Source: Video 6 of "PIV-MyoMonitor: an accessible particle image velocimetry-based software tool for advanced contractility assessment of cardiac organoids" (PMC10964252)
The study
The authors present software that measures movement in videos of heart models grown from human induced pluripotent stem cells. It divides each image into small windows and matches them between consecutive frames to calculate displacement velocity.

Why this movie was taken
It is one of the software's video outputs for a cardiac organoid, probably day 30 and from the C2N3 line, with no drug mentioned. It is a computed map, not a direct image of the tissue. Colour gives the size of the local deformation velocity, from dark purple (0) through blue, green and yellow to dark red (nearly 300; units not printed, direction not shown). There is one panel. The frame number is printed above it; no time or scale bar is shown, and the frame interval is not stated for this file.

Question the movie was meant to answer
Where in the field is motion detected, how strong is it, and how does it vary over time?

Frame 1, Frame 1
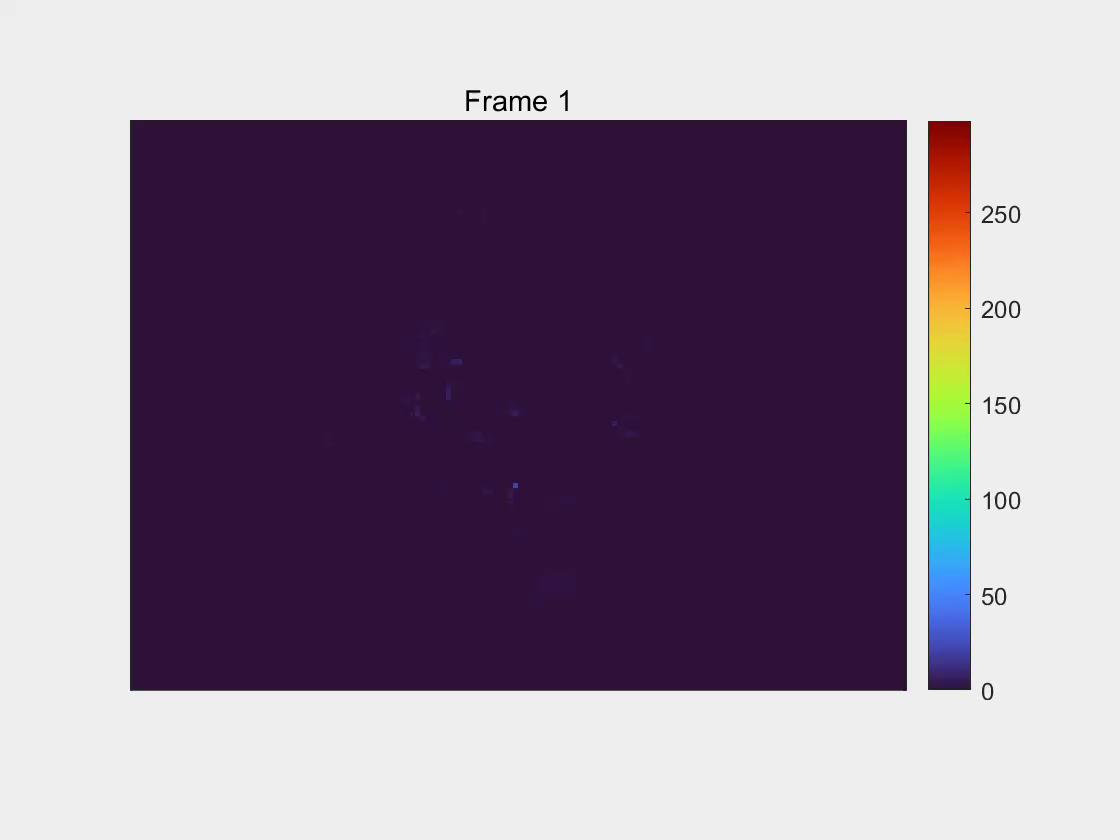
The system is a cardiac organoid, a ball of heart tissue grown from human induced pluripotent stem cells and probably about 30 days old. In such tissue, cardiomyocytes are typically joined by adhesion junctions and gap junctions, often alongside non-muscle cells. An action potential starts in spontaneously active cells and spreads through the gap junctions. Calcium then enters each myocyte and triggers further release from the sarcoplasmic reticulum, and myosin pulls on actin until calcium is pumped away and the tissue recoils. The map reports how fast each patch moves between consecutive frames, so shortening and relaxation both register as speed, whereas resting tissue and tissue held briefly at full contraction both read near zero. Passive tissue dragged by contracting neighbours also registers. The experiment asks where this organoid moves, how strongly and with what rhythm.

Right now the organoid is almost still, most likely resting between beats, though one frame cannot exclude a pause at peak shortening. Nearly the whole field sits at zero, with only faint, scattered patches in the central region and one isolated window at a few tens of units. A coordinated contraction should move neighbouring windows together, so these specks are probably matching noise or slight residual motion. The organoid's outline cannot be read while it is this quiet.

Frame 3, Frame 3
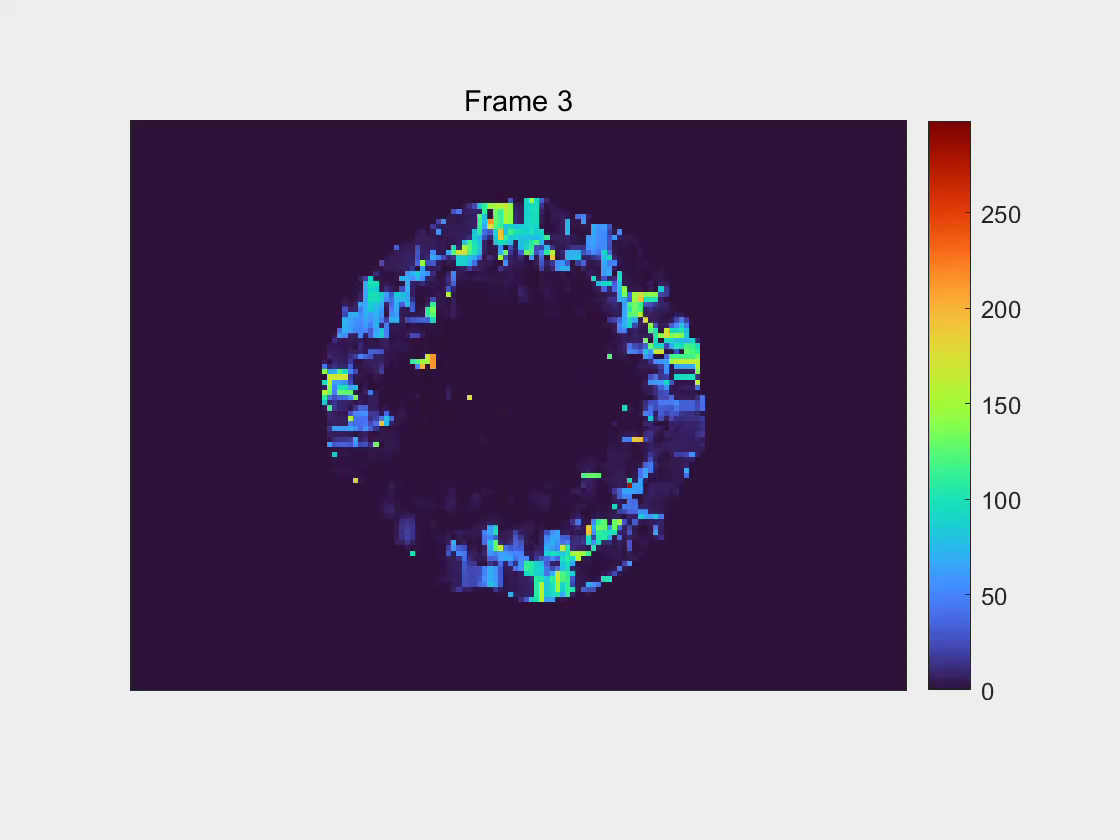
The organoid has started to move as a unit, most likely the active phase of a beat. It was still quiet at frame 2, then within one frame step much of its rim moved together at roughly 50 to 150 units. The matching bright-field view of the same organoid shows it leaving its resting position, so this is not recoil. Motion appears on nearly opposite sides at once, so excitation probably crossed the gap-junction-coupled tissue too quickly for this frame rate to show where it began.

The bright-field outline hardly shrinks: its area changes by well under one percent while the body shifts sideways and slightly upward by about 2% of its radius. Muscle is nearly incompressible, so shortening in one direction must bulge the tissue in another, and uneven pull or a support on one side probably turns much of the beat into a swing. A swinging body carries its middle along, so the near-zero centre need not be still; it is almost black in bright field and offers nothing to match. The lower-left edge really does move least in this step, and refractile material lies against it there, so it may be restrained. Isolated fast windows inside are probably mismatches.

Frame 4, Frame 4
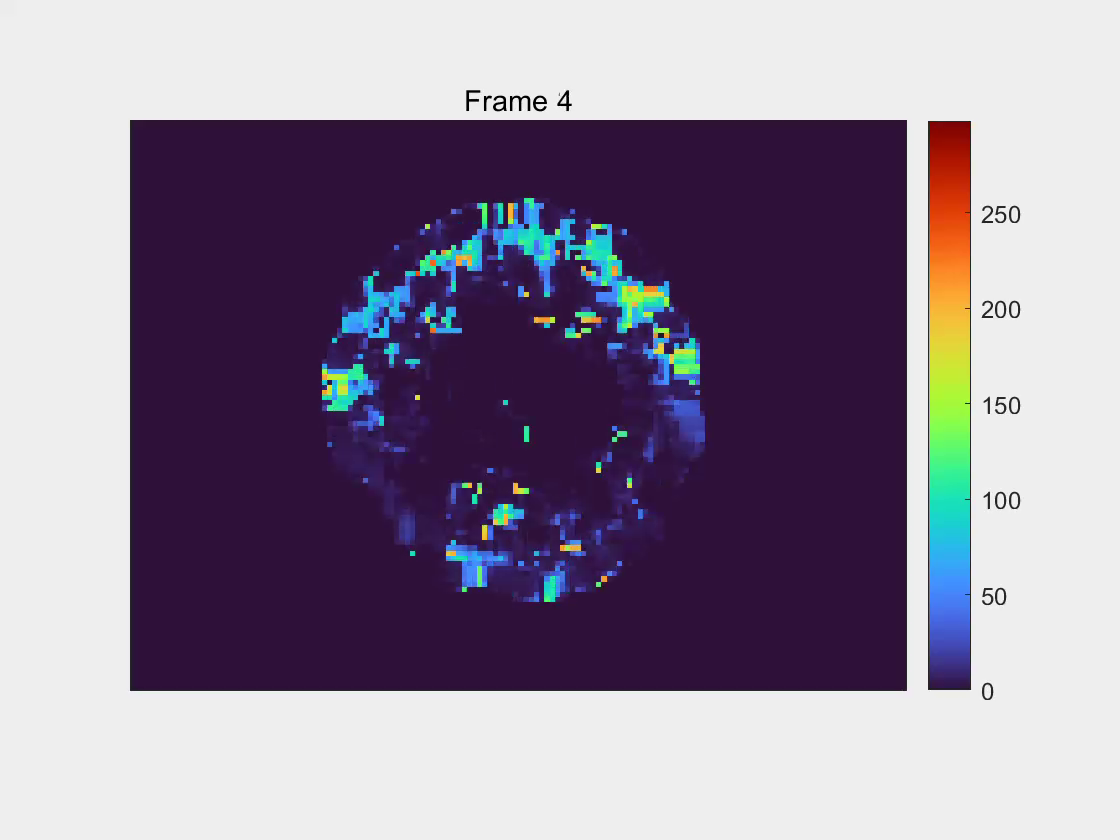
The organoid is still within the same movement, most likely contracting, but it is swinging in a new direction rather than simply continuing inward. The matching bright-field view shows it shift mainly sideways in the last step and now turn back across and upward, reaching a second position about as far from rest. The upper rim and left edge keep moving at roughly 50 to 150 units, and the upper-right shoulder is fastest, with some windows above 200; its outline really does travel furthest, about 3% of the organoid's radius.

The lower-right rim has dropped almost to zero, and the bottom has partly quietened. In bright field the lower-right edge also slows to about a third of its last step, so failed matching is not the explanation. That side probably lies near the pivot of this part of the swing. Its myocytes may still be contracted, since the map shows speed rather than force.

Motion also appears further inward above and below the centre, but these fragments are broken and lie in tissue too dark to track, so many are probably mismatches. The lower-left sector reads almost nothing although its outline moves by about 1% of the radius, so the map underreports it and its silence does not prove passive tissue.

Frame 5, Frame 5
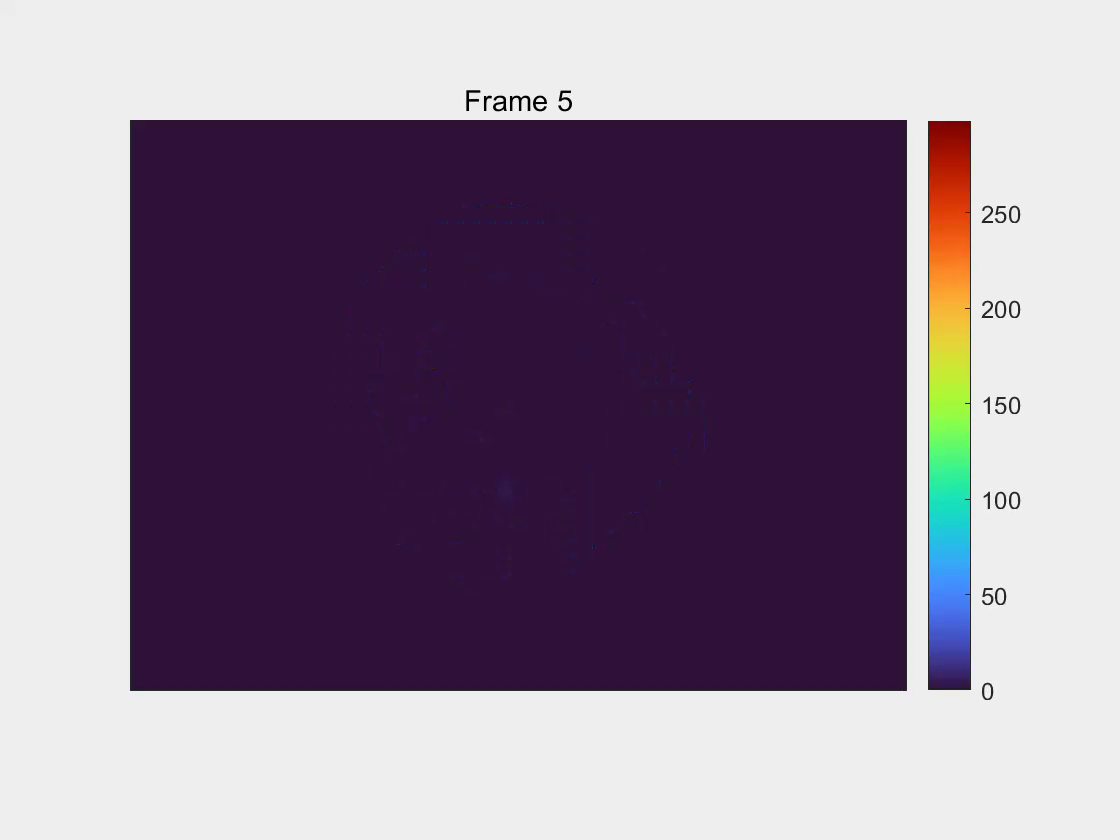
The organoid appears to stop everywhere within one frame step, but most likely the source recording has repeated a frame while the tissue was held away from rest. The rim that moved at roughly 50 to 200 units now reads near zero all the way around. In the matching bright-field view the whole outline is unchanged to within about 0.02% of its radius, although it still sits about 2% of the radius from its resting position. A real turning point would leave small, uneven motion, because regions that moved so differently one step ago would be unlikely to halt together so exactly.

The displaced position rules out a return to rest. The myocytes are therefore probably still generating tension, with calcium still raised, and the true turning point may lie within or beside this interval. How long the organoid holds its contracted shape cannot be read from this zero.

The scattered fast windows inside vanished with the rim motion, but comparing two near-identical images would remove any signal, so their loss says nothing about whether they were real movement or mismatches.

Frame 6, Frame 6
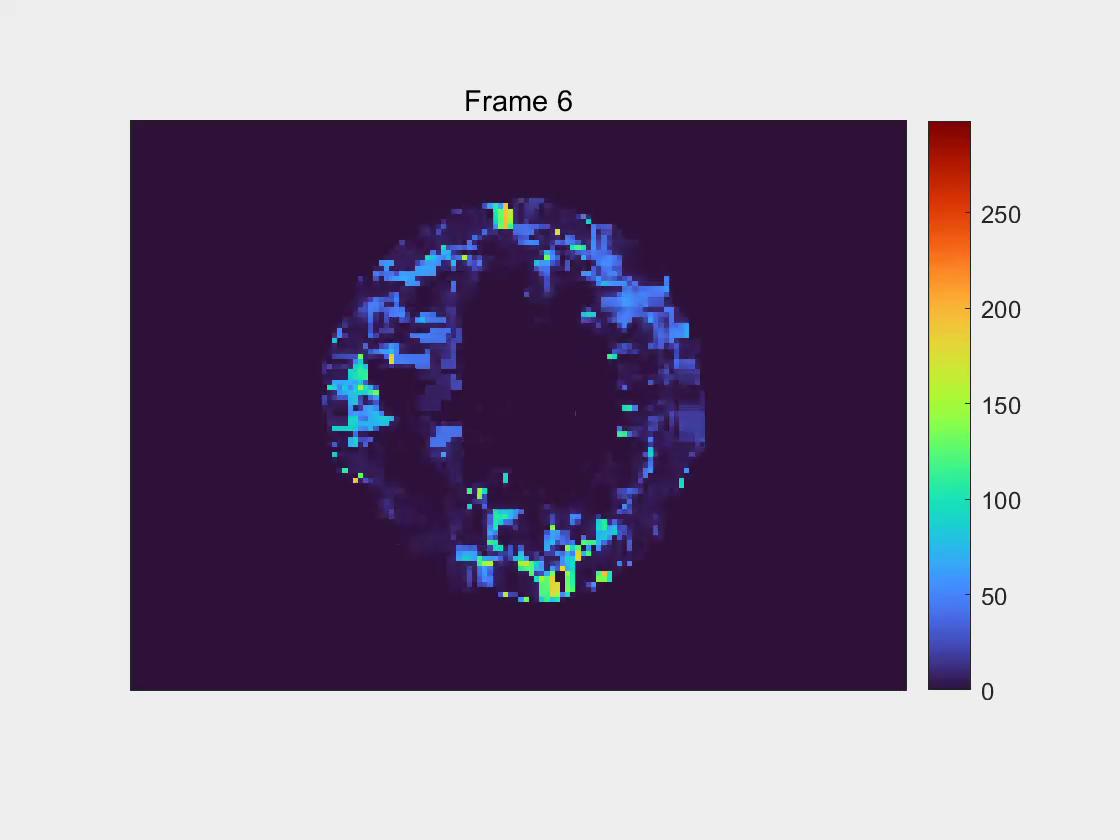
The organoid is moving again and is recoiling as its myocytes relax: in the matching bright-field view its outline covers about 80% of the distance back to rest in this one step. In cardiomyocytes, SERCA pumps calcium back into the sarcoplasmic reticulum and the sodium-calcium exchanger expels some of it; myosin then releases actin, and stored elastic strain pushes the tissue back.

Much of the ring moves at about 30 to 100 units. The upper-right shoulder has slowed from its frame 4 peak to roughly 50, while the bottom moves fastest, with patches of about 130 to 200. The outline explains the contrast. The bottom had ended furthest from rest, nearly 3% of the radius, and the shoulder only about 2%; each now recovers a similar fraction. The bottom simply has further to go, so a separate relaxation schedule is not needed. Single fast windows remain doubtful.

The lower-left sector is weak again in the map, but its outline moves by almost 1% of the radius, so it takes part in the recoil. The core still registers no motion, as expected where there is no texture to follow.

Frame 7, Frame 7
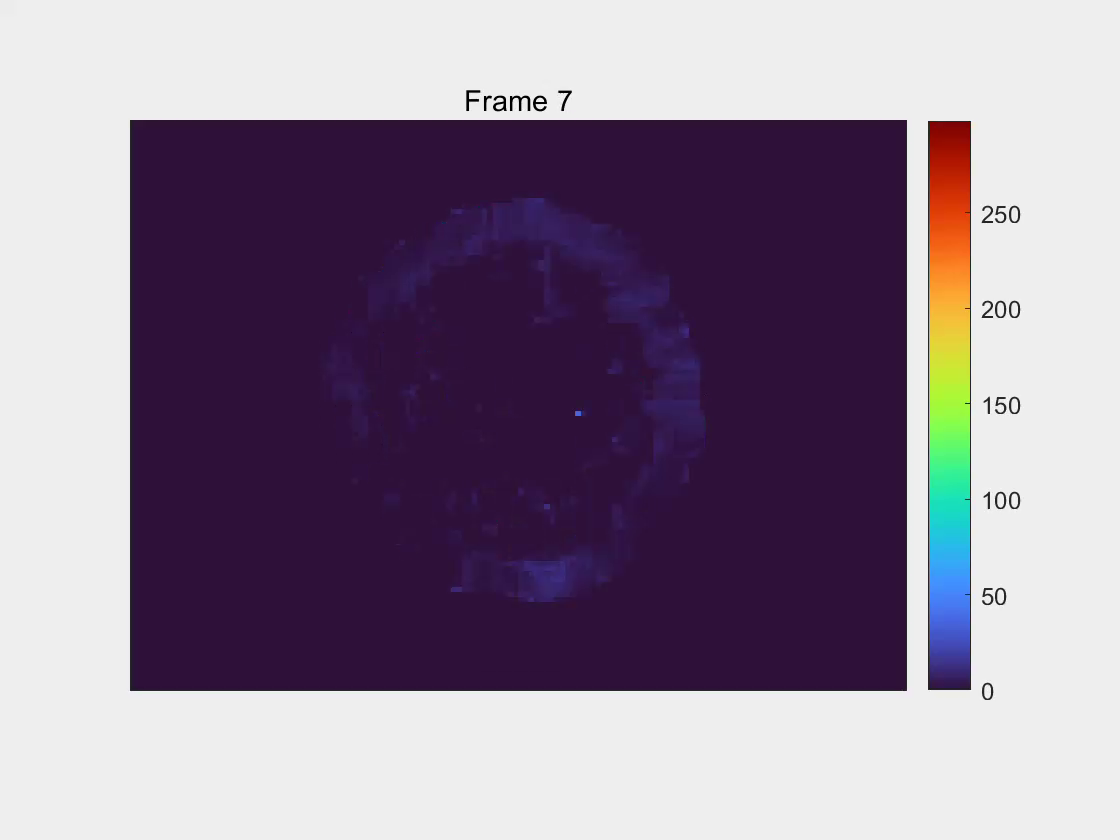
The organoid has slowed sharply but not stopped, in the late, gentle part of relaxation. As calcium falls and fewer myosin heads stay attached, the stored strain driving recoil runs down, so the tissue creeps toward its resting shape. Patches of roughly 50 to 200 units have given way to a smooth band of about 4 to 6, reaching about 10, along the top, right side and bottom and fainter on the left. The matching bright-field outline moves by only about 0.2% of its radius, toward rest, and more than halves its remaining offset. That direction makes a slow turning point within the beat unlikely.

Neighbouring windows agree, so this weak motion is real, and the ragged fast patches of frame 6 may partly reflect matching that struggled with large displacements. The bottom is still among the fastest regions, supporting genuine movement there. The lower-left rim is nearly silent in the map, though its outline still creeps at about half the speed of the rest. The core shows no coherent motion; its single brighter window is probably noise.

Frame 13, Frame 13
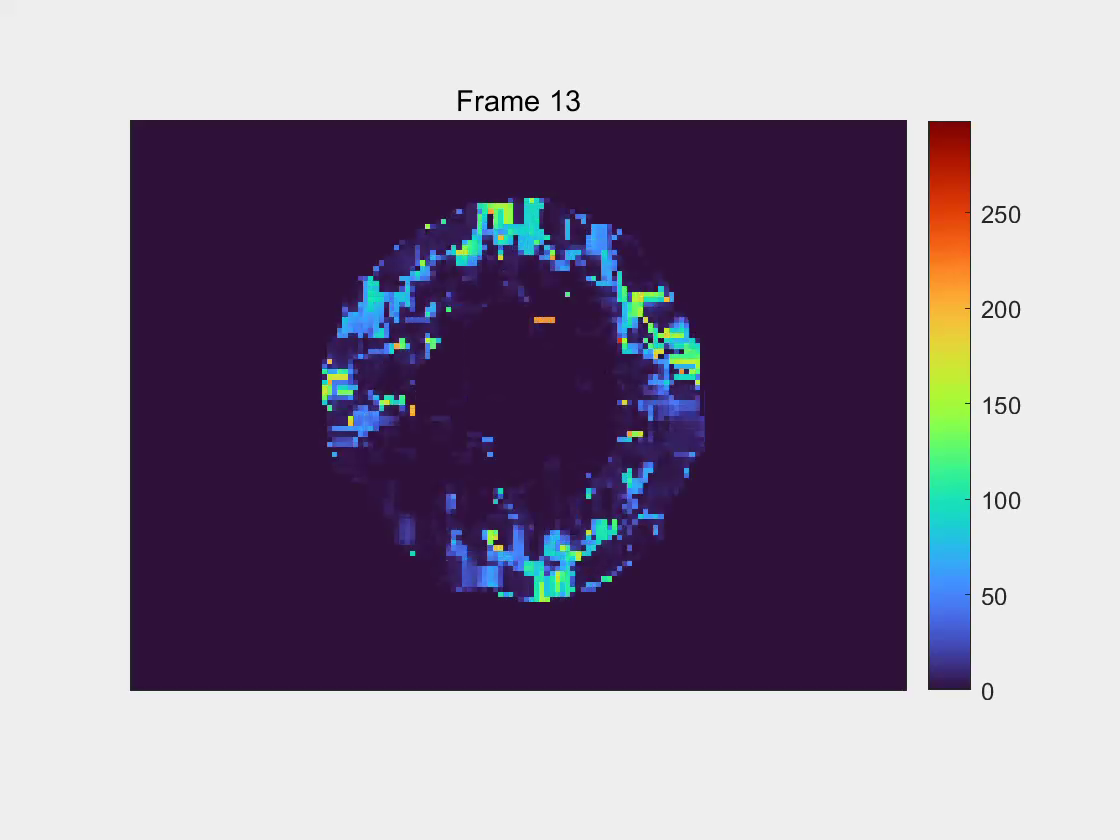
The organoid has finished relaxing, rested and begun a second beat. The faint rim motion of frame 7 faded further at frame 8, and the tissue was almost motionless from frames 10 to 12, which supports late relaxation over a mid-beat turning point. At frame 13 most of the rim moves again within one step, at about 50 to 160 units, probably renewed contraction. Pacemaker-like myocytes typically depolarise through funny current and calcium-driven sodium-calcium exchange until they fire, so the quiet period is probably electrically active.

The two onsets, at frames 3 and 13, are ten frames apart; one interval gives a cycle length but cannot show regularity. The bright-field outline again shifts sideways by about 2% of its radius, nearly the same path as in the first beat. The lower-left sector again lags, and the dark core again gives no readable motion.

At frame 9, fragmented motion appeared inside while the rim stayed nearly still. A real contraction should have pulled the rim. The background around the organoid changed in the same step, so this was most likely a source-video compression refresh that created mismatches in the dark interior.

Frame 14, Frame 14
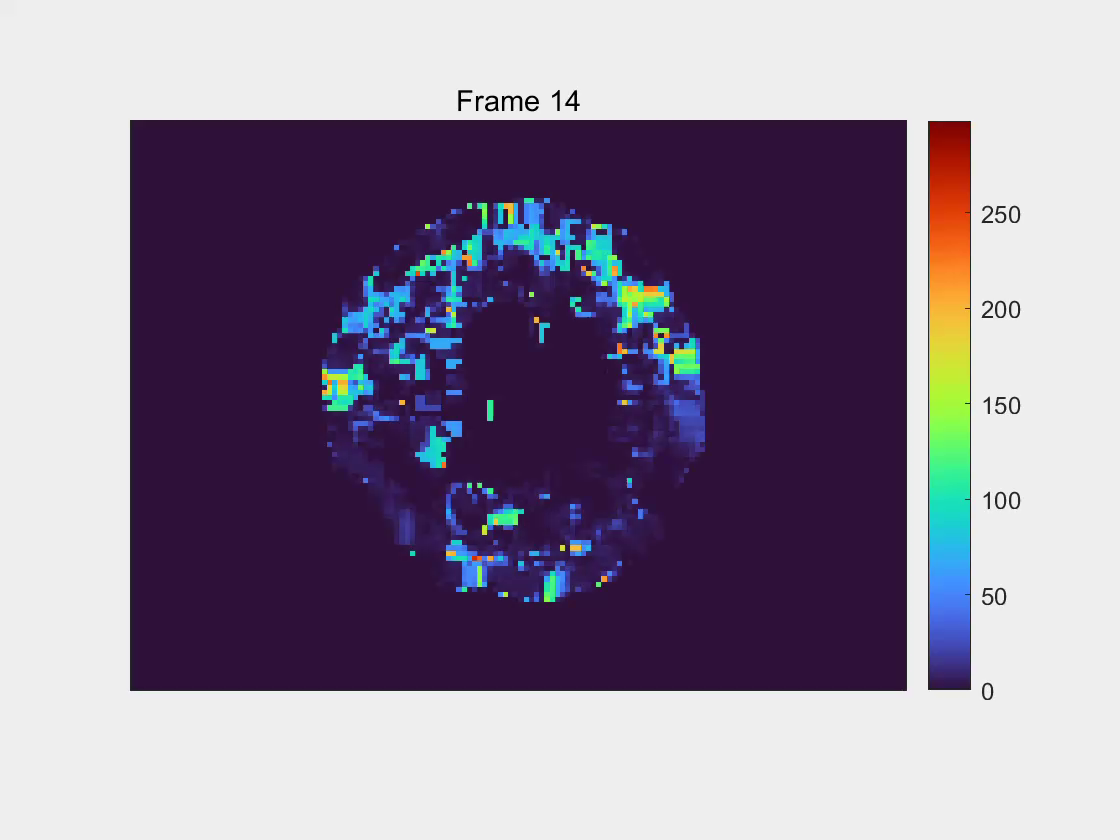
The organoid is continuing its second beat, most likely still contracting, and it repeats the regional sequence of the first. As at frame 4, one step after onset, the upper rim and left edge keep moving at roughly 50 to 150 units and the upper-right shoulder strengthens, with some windows above 200. The lower-right rim again falls almost silent and the bottom breaks into patches.

The matching bright-field outline repeats this too: the organoid turns back across and upward, its upper right travelling about 3% of the radius and its lower right less than 1%. The uneven rim motion is therefore real and not a recurring tracking failure. The body probably follows the same swing each time, set by a lasting pattern of muscle, stiffness or support; a similar activation route could contribute.

Motion again reaches inward, especially on the left, but its fragments hardly match those of the first beat while the rim pattern matches closely, so most are probably mismatches. The lower-left rim shows only a faint, smooth trace although its outline moves by about 1% of the radius, and the core remains near zero.

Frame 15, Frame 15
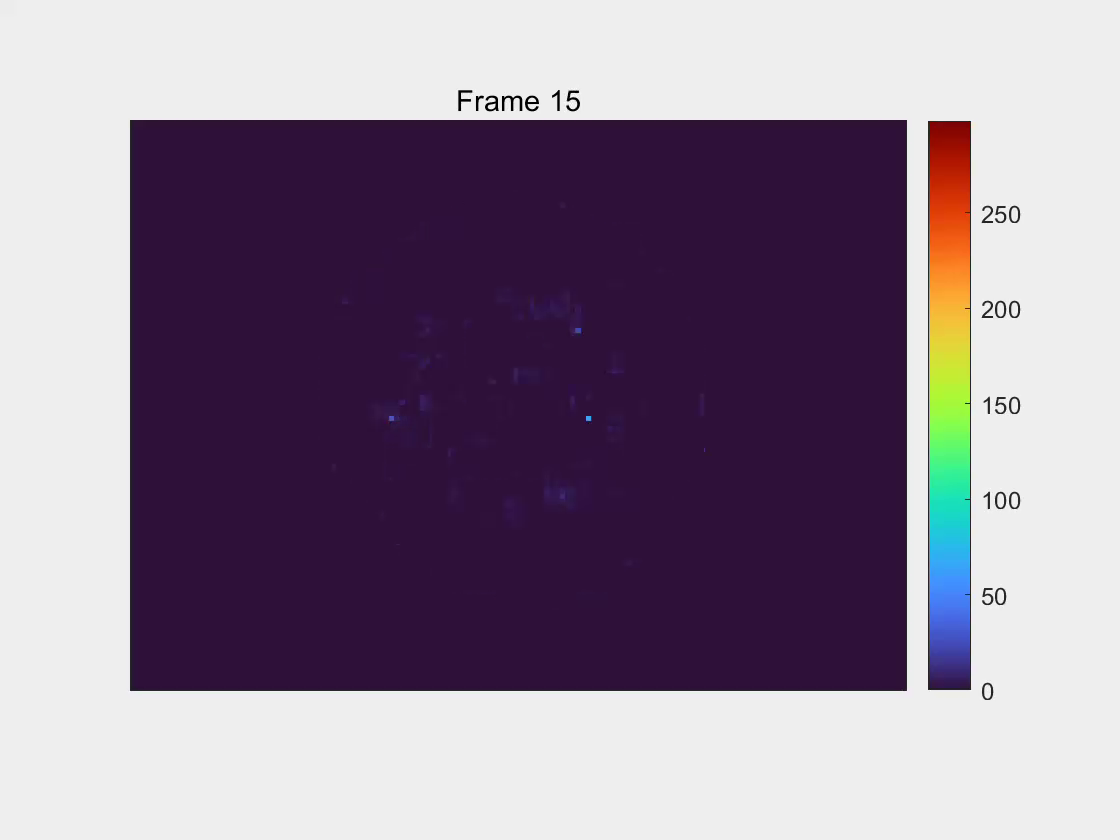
The organoid again appears to stop almost everywhere, two steps after the beat began, just as in frame 5. The rim drops from roughly 50 to over 200 units to near zero, leaving faint interior traces and a few lone windows of about 30 to 60 that are probably noise.

As in the first beat, the matching bright-field outline is unchanged all the way around while still displaced by about 2% of the radius. The most likely cause is a second repeated source frame, not a true pause. Regions that moved so unevenly one frame ago would be expected to turn around at slightly different times, and none shows even a small residual movement.

The tissue is nevertheless away from rest, so the myocytes are probably still under tension with raised calcium, close to the turning point of the beat. Repeats inserted by frame-rate conversion could fall at the same phase in both beats, and would lengthen the apparent contracted phase. How long the organoid really stays contracted remains unknown.

